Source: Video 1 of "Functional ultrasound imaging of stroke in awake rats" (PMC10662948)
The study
The authors train adult male Sprague-Dawley rats to accept body restraint and head fixation, block the distal branch of the left middle cerebral artery (MCA), and use functional ultrasound to follow brain blood volume and whisker-evoked responses without anaesthesia.

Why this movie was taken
It is the live record of the stroke induction. A drop of 20% ferric chloride (FeCl3), a clot-inducing agent, is put on the MCA through a separate cranial window. After an opening title card, the left panel shows raw µDoppler images of one coronal brain section (about bregma -3.4 mm, dorsal up); brightness is roughly proportional to cerebral blood volume. The right panel plots relative blood volume (rCBV, % of baseline) against time in minutes, in colours matching the red and blue boxes on the image; the movie does not name the boxed regions. Vertical lines mark FeCl3 deposit and MCA occlusion. Images were acquired at 1.25 Hz, with about 100 µm lateral resolution; playback is sped up. A clock is printed on the image (last reading 03 hr 13 min; the plot axis ends at 180 min). No scale bar.

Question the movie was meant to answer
Does blood volume change after FeCl3 is applied, and if so where, when and in what pattern over time?

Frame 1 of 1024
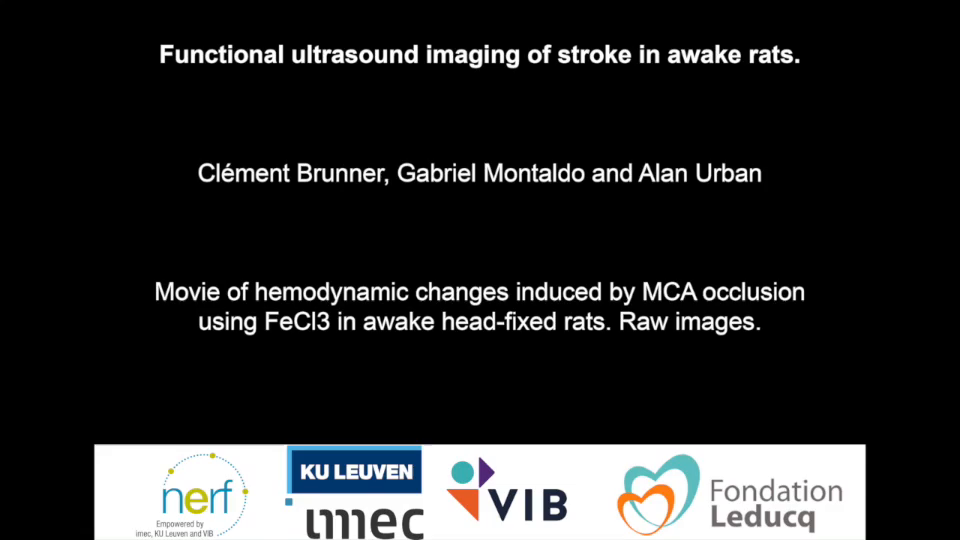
The system is the blood supply of an awake rat's brain. The distal MCA runs over the lateral cortical surface and sends penetrating arterioles down into the grey matter, which feed capillaries that drain into veins. Neurons store little energy, so they depend on continuous flow. Smooth muscle, pericytes, endothelium and astrocytes normally match that flow to local activity, and anaesthesia would alter this coupling. Surface anastomoses with the anterior and posterior cerebral artery territories can offer a partial detour if the MCA fails.

The experiment will test that supply by placing FeCl3 on the MCA. In other work, ferric chloride crossing the vessel wall injures endothelium and draws in red cells, platelets and fibrin, building a clot from inside an otherwise intact artery. The µDoppler signal comes from moving red cells, so a loss of signal will mean less moving blood, not directly dead tissue. Blood volume would be expected to fall mainly in left lateral cortex, with deep and opposite-hemisphere vessels as internal comparisons.

The frame shows only the title card, which announces raw images of MCA occlusion in awake head-fixed rats. No vessel or rCBV trace is visible yet, so the brain's baseline state cannot be judged.

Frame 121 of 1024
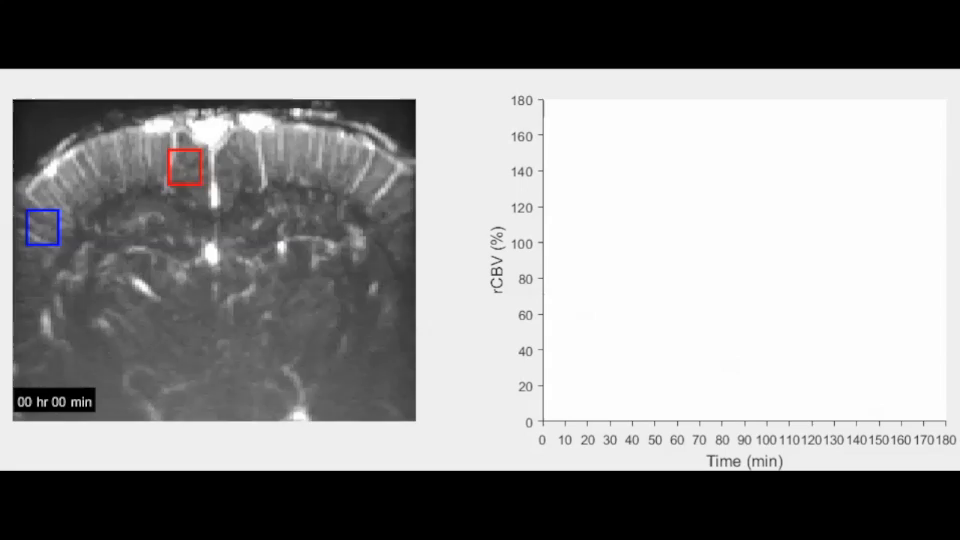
The awake brain is still fully perfused on both sides at clock zero, before any clot has been made. Pial vessels cover the cortex, and closely spaced penetrating arterioles and ascending venules cross the grey matter at right angles to its surface, so each column of cortex depends on the surface network above it. The strongest midline signal at the top is probably the superior sagittal sinus collecting cortical venous blood. Beneath the cortex, hippocampal and thalamic vessels form a sparser, less regular pattern.

The two measured regions lie in the same hemisphere. The lateral one is probably in MCA-fed cortex, while the medial one, close to the midline, is probably retrosplenial cortex fed mainly by the anterior cerebral artery. Comparing them should separate loss of MCA supply from effects that reach cortex with another source. The rCBV plot is still empty, so this is a starting anatomy, not yet a measured response.

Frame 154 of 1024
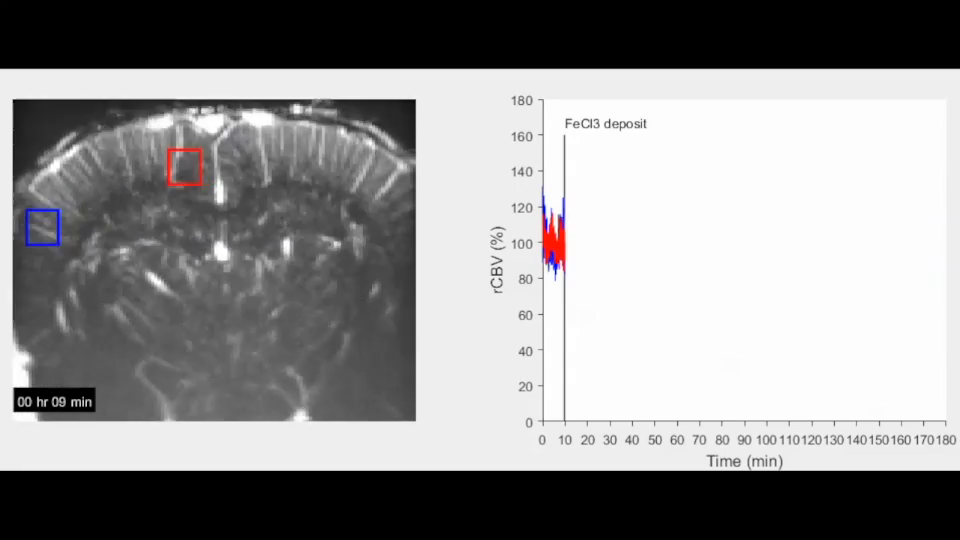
The cortex held a stable resting blood supply for about ten minutes, and FeCl3 has only just reached the MCA. Both regions fluctuate around 100% of baseline, mostly between about 80 and 120%, with no sustained drift. In an awake rat, such swings probably combine vasomotion, arousal and neural activity that changes arteriolar tone, plus some movement. They set the bar: only a drop that goes clearly beyond this range and lasts will count as lost perfusion.

At the deposit mark, the penetrating vessels of left lateral cortex still carry moving blood, including those inside the lateral box. The MCA is therefore still delivering; in other work, ferric chloride needs minutes to damage endothelium and build a blocking clot. The midline vessels abruptly take a different shape and a strong signal appears at the left ventrolateral edge, probably because the application disturbed the head or imaging plane, so neither should be read as a vascular response.

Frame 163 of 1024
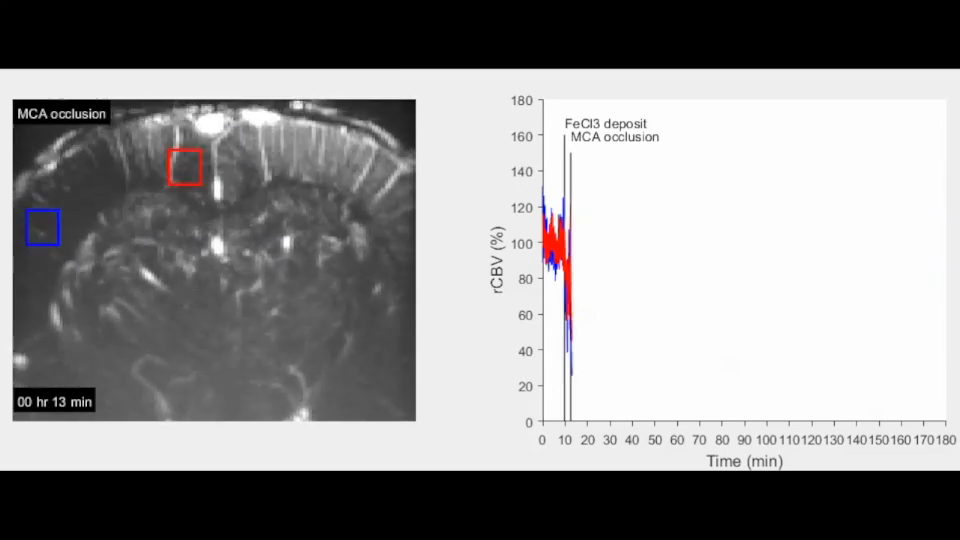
The MCA has stopped feeding left lateral cortex, about three minutes after FeCl3. The penetrating vessels there still carried blood at 11 min, began to vanish at 12 min and were nearly all silent by 13 min, as lateral rCBV plunged to about 25%. So abrupt a loss suggests a clot that sealed the lumen after a short build-up, stranding the arterioles, capillaries and veins downstream together.

The silent zone reaches up into dorsolateral columns and ends sharply against still-perfused medial columns, while deep and opposite-hemisphere vessels persist, so this is territorial ischemia rather than a failing heart. Patchy signal at the left surface could be residual pial flow or overlying tissue.

Both regions dipped briefly after the deposit while lateral vessels stayed visible. The vessel pattern that changed at the deposit has not changed back, so the imaged section itself has probably shifted, and percentages of baseline are only approximate from here on. Medial rCBV has now also fallen to about 45%, although its larger vessels remain, and columns at the edge of the silent zone dim at the same moment. Diverted flow, an early spreading depolarization with vasoconstriction, or movement could explain this; whether it recovers will help decide.

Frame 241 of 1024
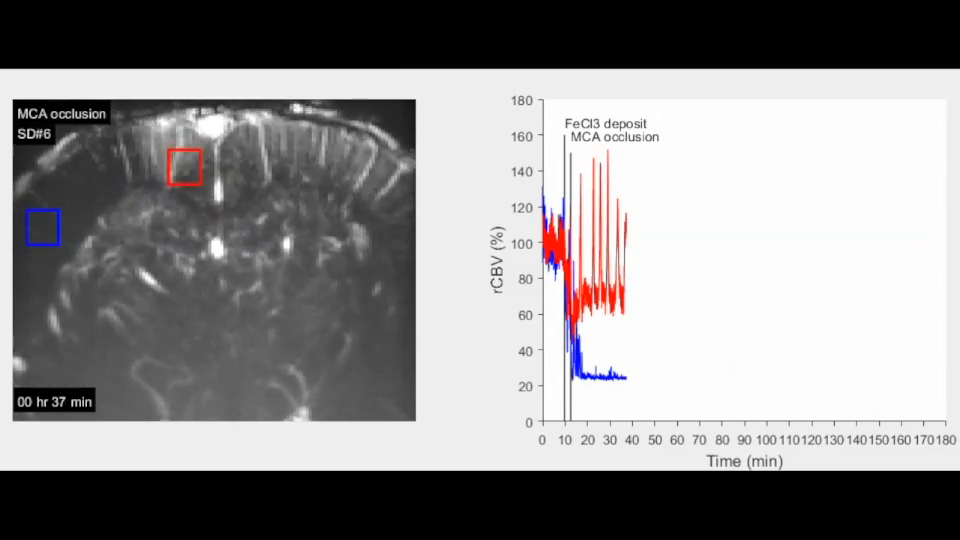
The still-perfused cortex beside the infarct territory is being crossed by repeated waves, and the ischemic zone has grown while they passed. Dorsolateral columns that fell silent at 13 min regained some blood from about 14 min, then lost it again between about 27 and 32 min. Failing collateral supply or wave-linked constriction could explain that second loss. Lateral rCBV made only brief partial returns until about 17 min, then flattened near 24%, probably close to the measurement floor.

Medial cortex recovered only to about 70%. The matching cortex of the opposite hemisphere also fades between about 10 and 30 min, by a broadly similar amount, so this lower level need not be stroke-specific; a systemic change or the shifted section may contribute. What is specific to the left is a series of brief surges at about 17, 23, 26, 29, 33 and 37 min, several to 140–150%, which the movie labels SD, presumably spreading depolarizations. In other work, energy-starved neurons and glia release potassium and glutamate, depolarizing neighbours in a slow wave.

In the waves near 29 and 33 min, columns bordering the silent zone dim within the half minute before medial cortex brightens. The wave probably arrives from the ischemic edge, constricting poorly supplied vessels and dilating better-fed ones; under ischemia, the early hypoperfusion can override the later hyperemia (PMC9259535). Blood volume alone cannot show the electrical event.

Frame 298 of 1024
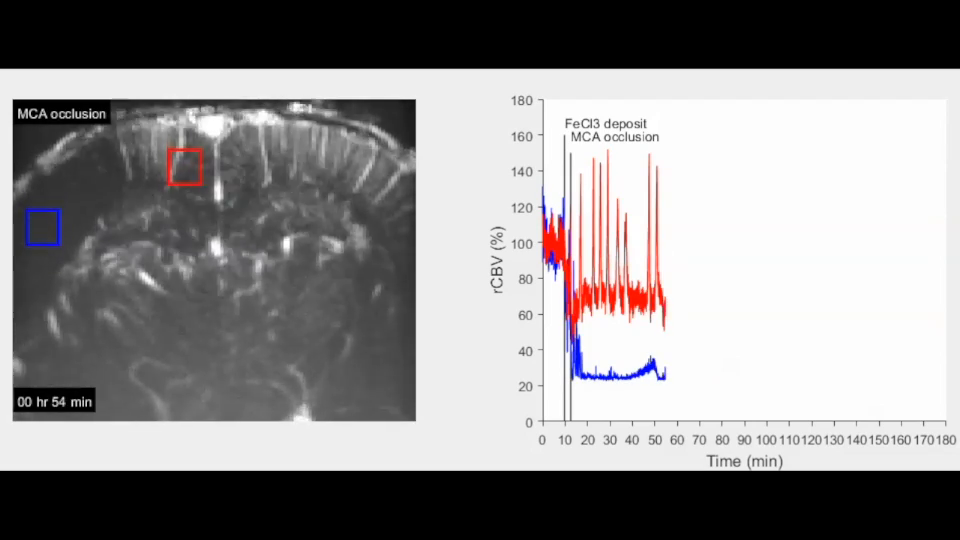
Both hippocampi have just filled with blood and begun to empty, the first such event in this recording. The left becomes fuller from about 52 min and the right joins by 53–54 min, while the large vessels and cortical columns hold their positions, so this is real dilation in tissue outside the MCA territory. By 54–55 min the left has already given the extra blood back. Seizure-like activity crossing through commissural connections, a depolarization or a change of state could each do this.

Left lateral cortex, meanwhile, briefly regained a trickle of blood and then lost it. Lateral rCBV crept from about 24% near 40 min to about 35% near 49 min, as small patches of moving blood reappeared around the lateral box, then fell back to about 24% by 51–52 min. The slow rise suggests a partly leaking clot or collateral vessels opening. The loss falls close to the second of two new medial surges, when columns at the ischemic edge also dim, so wave-linked constriction is possible as well as renewed clotting.

Those surges, at about 47 and 51 min, follow a pause of roughly ten minutes and still reach 140–150%, so medial arterioles probably retain their capacity to dilate. Medial cortex otherwise stays near 70%, dipping to 50–60% at the end.

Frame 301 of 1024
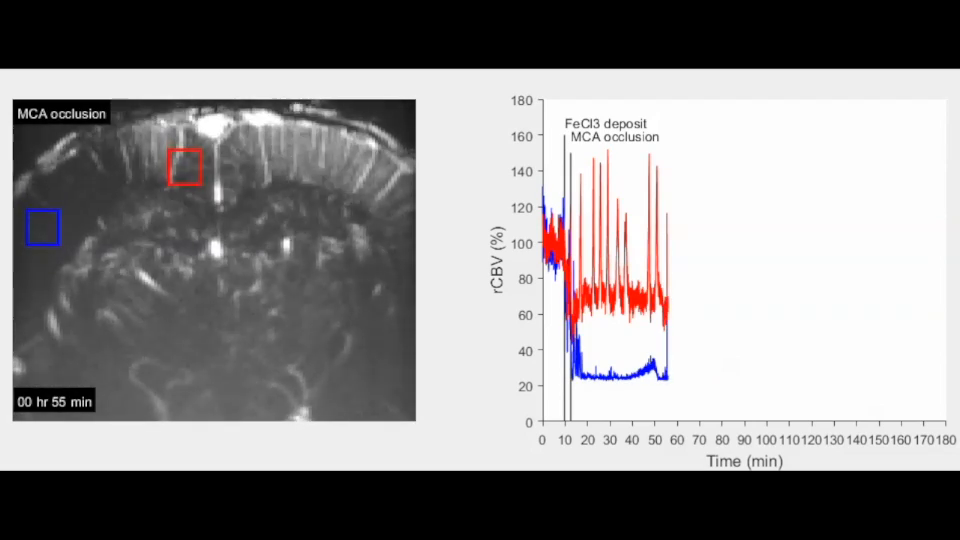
Both hippocampi have emptied, and they now hold less blood than before they filled. Their diffuse signal drops on both sides below the level of the preceding hour, while separate deep vessels keep their places and thalamus is unchanged. This looks like vasoconstriction following intense activity; in other work, hippocampal seizures are followed by lasting hypoperfusion (PMC5154758). Whether the deficit persists will test that idea. As the hippocampi empty, cortex opposite the stroke becomes fuller between its vessels.

The movie labels a ninth spreading depolarization at 55 min, but the evidence for it here is weak. Medial rCBV jumps to about 117% while lateral rCBV leaps at the same instant to roughly 55–60%, and both drop straight back. A slow wave would not be expected to hit two separated regions at once, and a real reperfusion would hardly vanish this fast, so movement probably made these spikes; movement just after a hippocampal surge would itself fit a seizure or an arousal. Left dorsal cortex brightens only slightly. Lateral cortex ends back near 24%, its penetrating vessels still silent: the MCA territory has not been reperfused.

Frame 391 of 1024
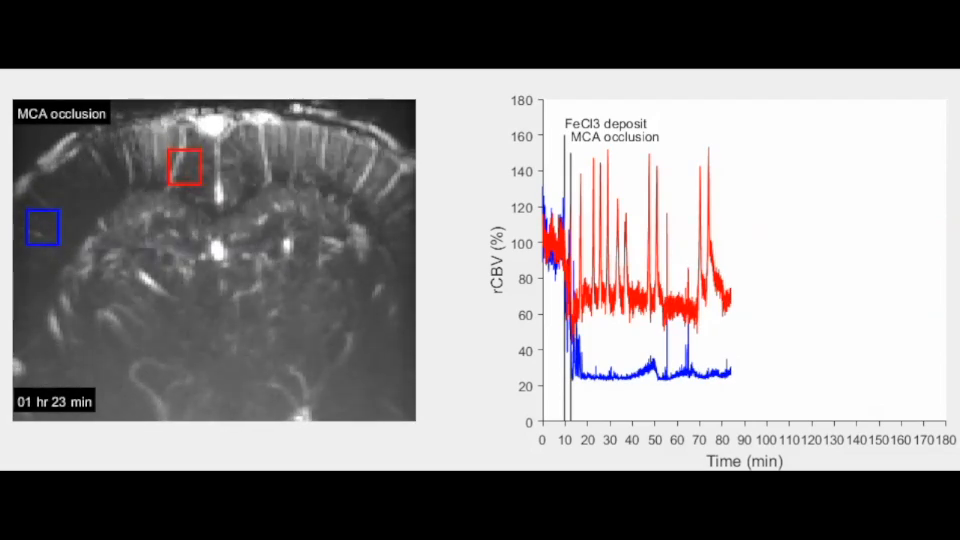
The cortex beside the ischemic zone rested, then produced another pair of waves. Medial rCBV stayed near 60–65% for about 14 minutes, then surged to about 140% at 70 min and 150% at 74 min. Before each peak, columns at the ischemic edge dim within the preceding minute, so the waves again seem to arrive from the lateral side. The second surge faded over several minutes, unlike most earlier ones, so vasodilator signals or ion recovery may be lasting longer. No broad surge followed the 55 min spike, so that event remains doubtful.

The hippocampi have meanwhile filled repeatedly: at about 63–65, 73, 82 and again 83–84 min. Each time the left leads and the right follows within about a minute. Large vessels keep their positions, but whole-image flashes at about 65 and 82 min show that the animal moved during two of these bouts. Left-to-right recruitment with movement fits seizure-like activity spreading through commissural connections; arousal should not favour one side so regularly. Between bouts both hippocampi stay below their level before 52 min, as expected of constriction after seizures, though a depolarization within hippocampus could also leave this.

Lateral cortex remains near 25%, still without effective reperfusion.

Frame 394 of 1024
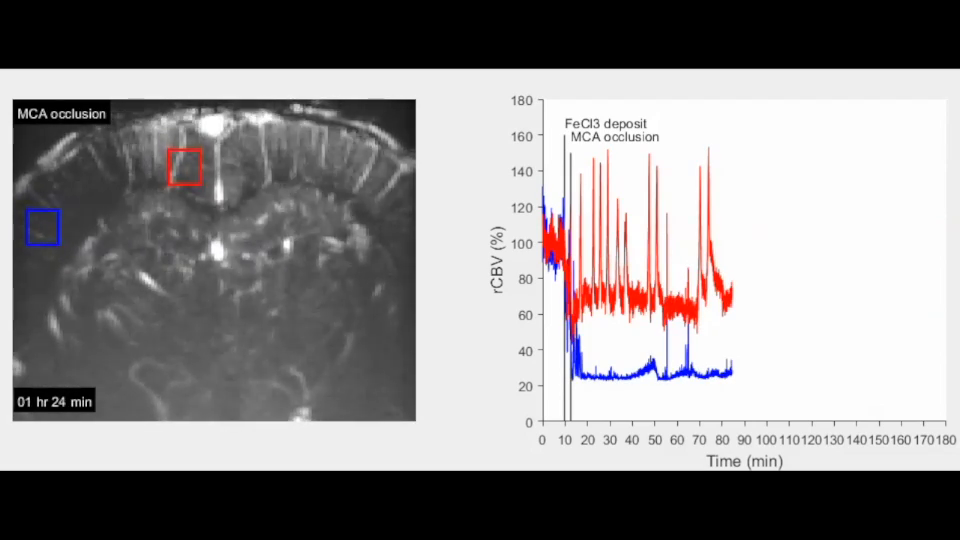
The extra hippocampal blood has passed from left to right. The left hippocampus, full at 83 min, has partly emptied, while the right fills within half a minute and reaches its fullest at about 84–85 min. Large deep vessels and cortical penetrating vessels hold their positions. This hand-over continues the left-leading pattern and fits activity recruiting the second hippocampus through the commissure better than a momentary movement or a shared arousal.

The cortex opposite the stroke loses some blood between its vessels while the hippocampus beneath it fills, which a general rise in blood pressure or arousal would not readily explain.

Left medial cortex does not join in with a wave: its rCBV stays near 65–75%, within its usual fluctuation and far from the 140–150% surges. It has settled again after the 74 min event, still below its pre-stroke level, probably through some mix of lasting constriction and reduced inflow. Lateral cortex remains at about 25–27%, its penetrating vessels silent. One short upward flick to roughly 35% does not persist, so it is not reperfusion.

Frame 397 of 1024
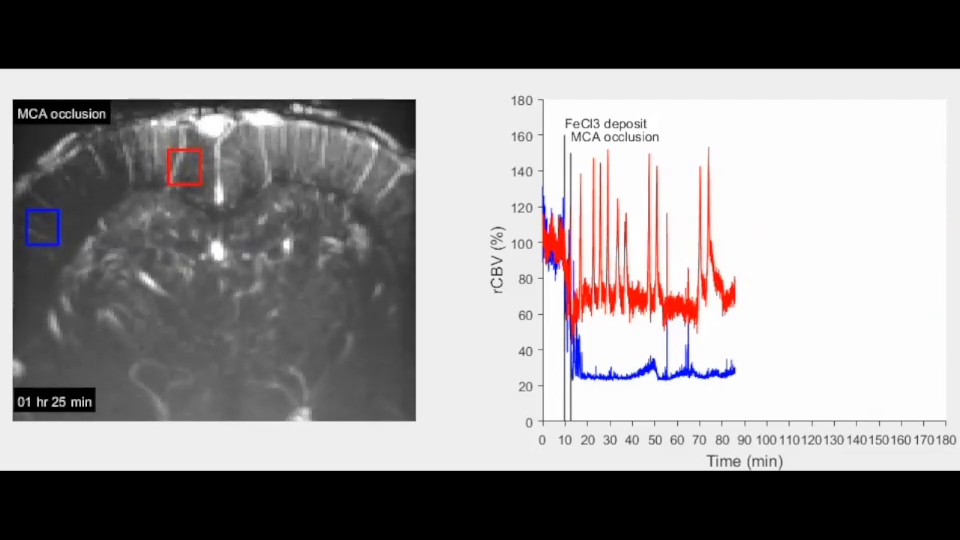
The right hippocampus gives back part of its extra blood while the left fills a second time, so the two sides are again similarly and moderately full. The cortex opposite the stroke, which had paled, now becomes fuller between its vessels. Hippocampus and overlying cortex therefore swing in opposite directions over this minute, which argues against one shared change in blood pressure and fits a local bout of activity with a cortical rebound.

Medial rCBV drifts up only slightly, from about 65–75% to 70–80%. That is within its usual fluctuation and lacks the steep climb of the earlier spreading depolarizations, so the cortex beside the ischemic zone is still between waves.

Lateral rCBV also edges up, to nearly 30%, but its penetrating vessels remain silent. In the 40–49 min episode a similar slow creep reached about 35% and then reversed, so a faint leak past the clot or some collateral inflow is possible, but this is not reperfusion.

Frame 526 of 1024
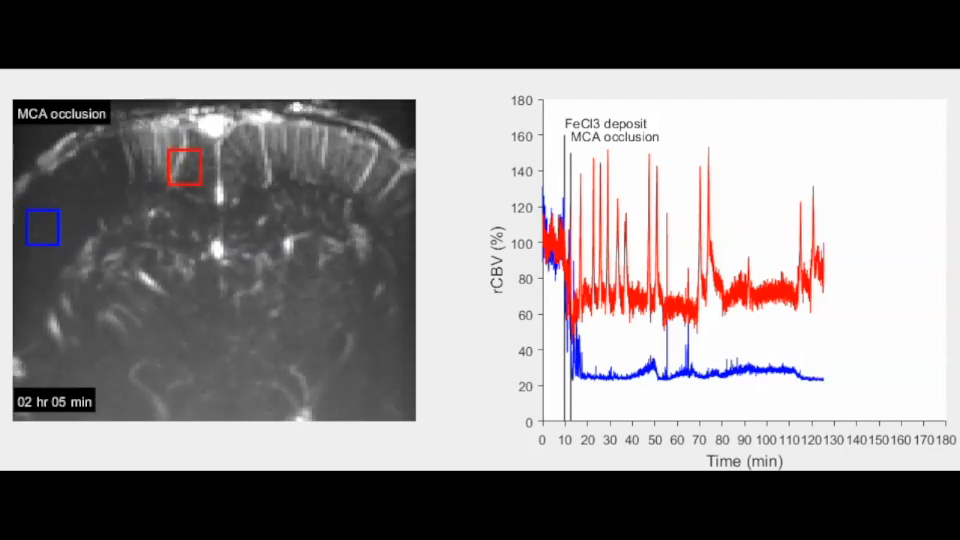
The hippocampi have stopped their bursts, and after nearly 40 minutes of quiet the cortex beside the ischemic zone has produced another pair of waves. Hippocampal fillings recurred on one or both sides until about 94 min, then ceased. Both sides have since been at their sparsest, about a third below their level just before the bursts. The deep thalamic signal barely changes, so lasting hippocampal constriction is more likely than a plane shift.

Medial rCBV held near 70–75%, then surged at about 115 and 121 min, probably new spreading depolarizations. Columns at the ischemic edge dim within about a minute before each. These peaks reach only about 125–130%, so the arterioles may have less dilating reserve, or the waves may be weaker here. Blood volume stays near 80–95% afterward, perhaps from lingering vasodilation, as after the 74 min event.

The infarct territory has also lost its last trickle. Lateral rCBV sat near 28–30%, then fell to about 24% around the first surge, and faint signal through the dorsolateral columns went dark with it. The 49–52 min loss also accompanied paired waves. Such repetition makes a link more likely: failing collateral flow could trigger depolarization, or depolarization could constrict starved vessels. The two changes are too close to order.

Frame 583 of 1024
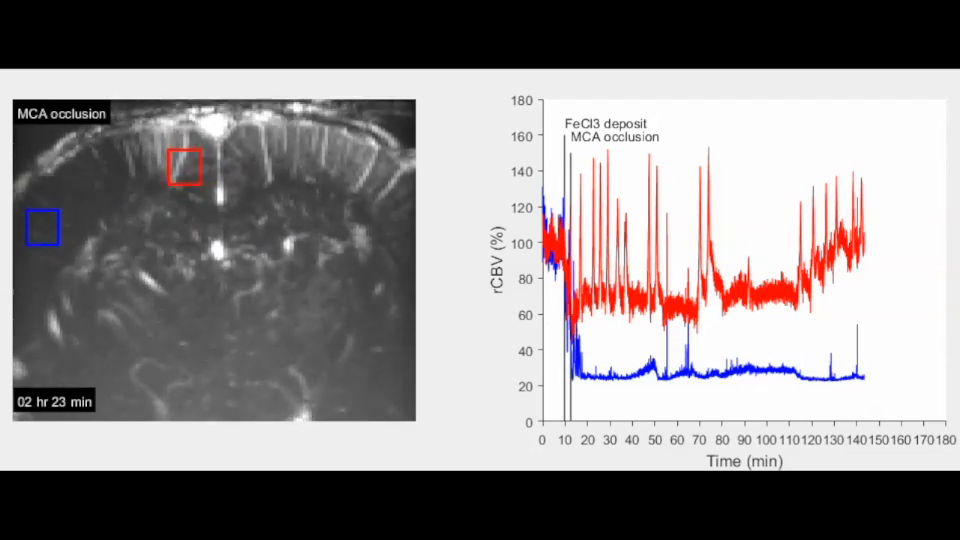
The cortex beside the ischemic zone has entered a sustained run of waves, so the 115 and 121 min "pair" was really the start of a cluster. Medial rCBV surges again at about 126, 131, 138 and 142 min, to roughly 133–140%, probably more spreading depolarizations; the movie counts the last as the seventeenth. Between surges, blood volume climbs from 80–95% to around 100%, while the matching cortex of the opposite hemisphere does not rise. Closely spaced waves may leave vasodilator signals too little time to clear, or collateral supply may be improving; normal blood volume does not prove normal flow or healthy tissue.

The hippocampi have also resumed their bursts. Both fill strongly at 127–128 min. From 137 min the left fills first, the right reaches the same fullness by 139–140 min, then the right empties and the left flares once more at 141 min before both fade. Opposite cortex pales at two of these peaks. The 127 min bout follows a cortical wave, whereas the 137 and 141 min fillings begin just before one, so neither event consistently leads. Seizure-like activity with commissural recruitment fits best; a depolarization entering the hippocampus is possible.

Lateral cortex stays near 24%; its isolated spikes at about 128 and 140 min coincide with the hippocampal bouts and vanish immediately, probably movement, not reperfusion.

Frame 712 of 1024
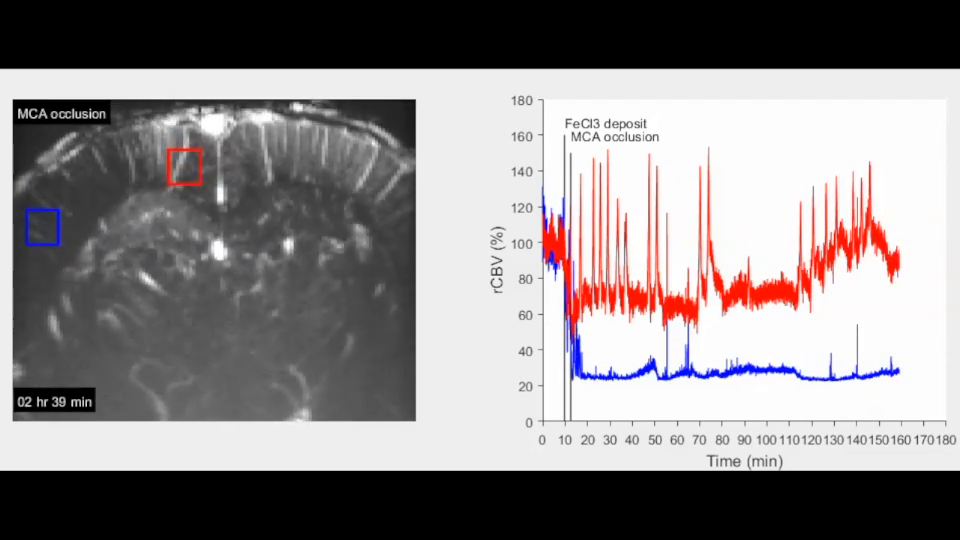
The wave cluster beside the ischemic zone has ended, and its extra blood is draining away. After a last surge to about 145% near 146 min, medial rCBV slides from roughly 105% to 85–90% with no new peak. Because the raised level fades once the waves stop, lingering vasodilation now explains it better than the improving collateral supply I suggested.

The hippocampi, meanwhile, go through another bout. Both fill strongly from about 154 min, this time with the right slightly ahead, and a whole-image flash at 155 min shows the animal moving during it. By 156 min the right has emptied, but the left continues alone: it refills at about 157 min, dips near 158 min and is full again at 159 min. Large vessels hold position, so this is real dilation in tissue that other arteries still feed. Repeated pulses on one side after a bilateral start fit seizure-like activity persisting in the left hippocampus better than brief arousal, although blood volume cannot show the discharges.

Lateral rCBV creeps from 24% to about 28%, with faint patches near the lateral box. A weak leak or collateral trickle is possible, but the territory remains ischemic.

